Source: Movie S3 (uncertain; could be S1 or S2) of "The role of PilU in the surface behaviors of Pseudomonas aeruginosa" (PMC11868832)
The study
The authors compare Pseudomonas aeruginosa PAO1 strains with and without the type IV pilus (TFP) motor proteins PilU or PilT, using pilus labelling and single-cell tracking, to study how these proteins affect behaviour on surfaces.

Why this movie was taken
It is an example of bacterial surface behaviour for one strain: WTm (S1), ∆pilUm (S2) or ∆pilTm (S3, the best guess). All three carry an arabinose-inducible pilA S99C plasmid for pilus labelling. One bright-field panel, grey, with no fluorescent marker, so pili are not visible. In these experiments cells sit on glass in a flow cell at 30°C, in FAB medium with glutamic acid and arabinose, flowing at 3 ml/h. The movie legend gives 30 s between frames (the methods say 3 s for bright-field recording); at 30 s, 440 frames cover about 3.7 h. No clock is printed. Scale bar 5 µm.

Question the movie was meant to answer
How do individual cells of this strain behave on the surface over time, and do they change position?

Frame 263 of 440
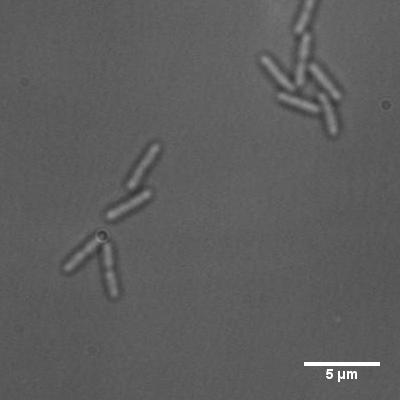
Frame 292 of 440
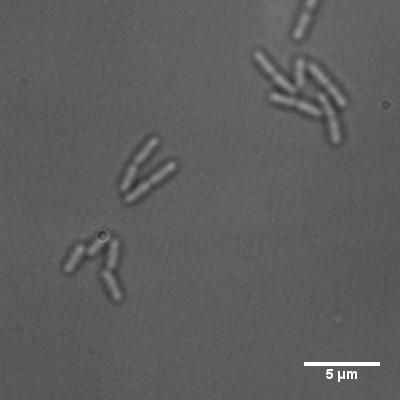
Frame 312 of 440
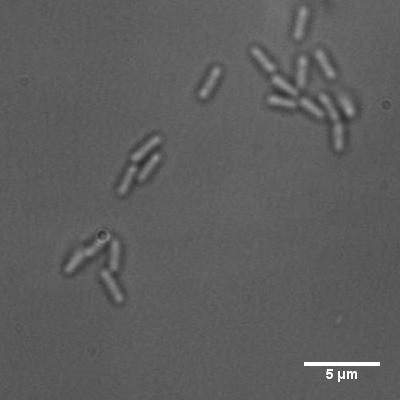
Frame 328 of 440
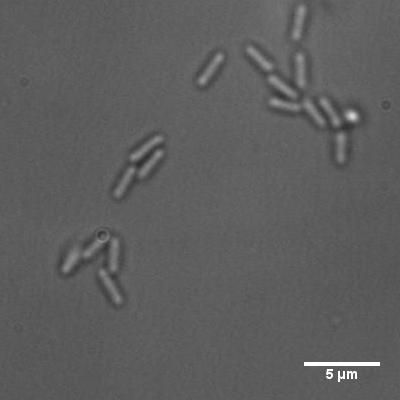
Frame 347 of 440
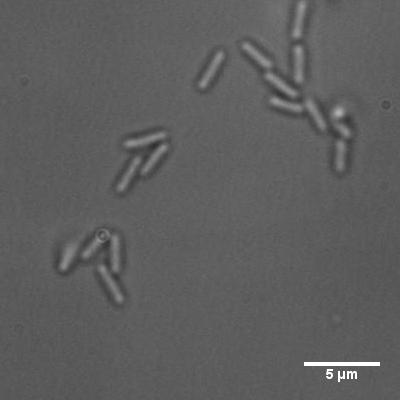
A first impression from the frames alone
Long flat runs are hard to reconcile with the best-guess ∆pilT label. Frames: after about 2 h of near stillness, one lineage moves several micrometres (277-312) and another cell travels 6-7 µm nearly lengthwise and in focus (355-363), in roughly opposite directions. Established: without PilT, pili should not retract efficiently and cells should not twitch. Inference: either the movie is ∆pilU or a quiet wild type, or ∆pilT cells have a retraction-independent way of travelling on glass. The second would be novel, but mislabelling or slipping is more likely.

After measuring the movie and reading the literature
Two real cell runs in an unlabelled movie
Two bacteria really do move about 5 and 8 micrometres across the glass, mostly lengthwise and in roughly opposite directions, but the movie has no strain name and the paper already describes such runs in the pilU mutant, so it is not evidence of travel without the pilus-retracting protein PilT.

Pseudomonas aeruginosa crawls by extending type IV pili and pulling them in. PilT is the main retraction motor; PilU helps it. The first reader saw two cells run in a movie guessed to be ∆pilT, where no pulling is expected. What could not be tested comes first: the file has no strain name, one of the three bright-field movies (s005) could not be opened, pili are not visible and flow direction is unknown.

The runs are real. Fixed specks stay put. Run 1 begins as a daughter leaves its sister at frame 303 and goes 5.3 µm by 314; 10 of 11 steps lie within 23 degrees of its long axis, though it tilts out of focus at 306-307. Run 2 begins with a tilted swing near the particle, then goes down and out of view: 6.5 µm net by 363, and the rear pole advances another 1.9 µm by 366. Seven of 9 steps lie within 27 degrees of the axis, including four even ones of 0.92-1.05 µm. A third cell moves 1.8 µm downward. The reader's first window also includes slow drift with growth and rotation.

So about 3 of about 25 objects run. Two of the three runs head down and one up, so drag is unlikely to explain all but is not excluded.

The conflict exists only if the ∆pilT guess is right, and nothing I opened supports it. Archive numbers are scrambled relative to the legends. The other bright-field movie opened, s008, grows as compact clumps with no lengthwise run, more like the paper's ∆pilT, although a cell settles or relocates in it and its rate of steps over 0.3 µm is no lower.

The paper says ∆pilU cells show long straight trajectories and short traces, while ∆pilT cells show only growth-related dots and no retraction (Fig. 2A). Speeds here, 1.0 and 1.7 µm/min on average, lie within its ∆pilU range. Against this, about 3 of 25 is below the 46% motile ∆pilU cells, and I could not match this movie to a Fig. 2A panel.

I conclude that this is probably ∆pilU (0.65), showing what the paper reports. ∆pilT with passive slipping is 0.17, quiet WT 0.08 and real PilT-independent travel 0.05. Mislabelling, one of the reader's two preferred explanations, is favoured; slipping remains open. The authors' file names, or a view of s005, would settle the label.

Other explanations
1. ∆pilT with passive slipping, flow drag or release from a tether, about 0.17. For: few runs; run 1 starts at division and tilts, run 2 starts with a tilted swing and has a sideways step; run 2 and the shorter run both head down. Against: run 1 and its lineage head up, and run 2 keeps four even lengthwise steps. Flow direction not measured.
2. Quiet WT (Movie S1), about 0.08. For: WT speeds fit. Against: the paper has 79% motile WT cells moving 84% of the time; here about 3 of about 25 objects run.
3. ∆pilT with real PilT-independent travel, about 0.05. For: nothing specific. Against: the authors saw no retraction and no twitching in ∆pilT.
4. Artefact of drift, splice or tracking, about 0.02. Against: fixed specks do not move, and both runs are plain by eye.
5. Frames 3 s apart rather than 30 s: set aside, because cells double in about 100-130 frames, impossible in 5-7 min (inference from the supplied frames).

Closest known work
Nearest: PMC11868832 (source, opened), long straight ∆pilU runs among near-still cells in the same assay. What is left as new: nothing, unless the file is proven to be ∆pilT.
PMC13584747 (opened, passages): about 10% of Myxococcus ∆pilU cells make rare, short movements, while pilT mutants are immotile as single cells. Same: rare movement. Differs: species, agar, minimal net displacement.
PMC12607626 (opened, passages): P. aeruginosa pilU mutants retract pili in a PilT-dependent way but do not twitch in a colony assay; pilT mutants do not twitch. Mentions residual PilTU-independent DNA uptake in V. cholerae, not travel.
PMC6762196 and PMC6821130 (abstracts only): PilU as a PilT-dependent or coordinating retraction ATPase.

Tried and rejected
File order as a guide to strain: scrambled. Matching tracks to Fig. 2A by eye: no match for main or s008.
Step counts: steps over 0.3 µm do not separate the movies, 54 of 4545 (1.2%) in main and 56 of 3680 (1.5%) in s008, against my reading; many are segmentation jumps. Steps over 0.8 µm: 18 and 6. Five-frame net moves over 1.5 µm: 13 of 4043 windows in main, 11 of them from just runs 1 and 2, against 1 of 3078 in s008. These windows overlap, so they are two events, not thirteen. In s008 the one window over 1.5 µm and the frame 274-278 flags were checked by eye and are tracking errors; its other flags, and main's at 342-343, were not checked. The first track of run 2 jumped to a still neighbour and was redone. s005 failed to open. Correction to my first draft: 11 windows, not 10, come from the two runs.

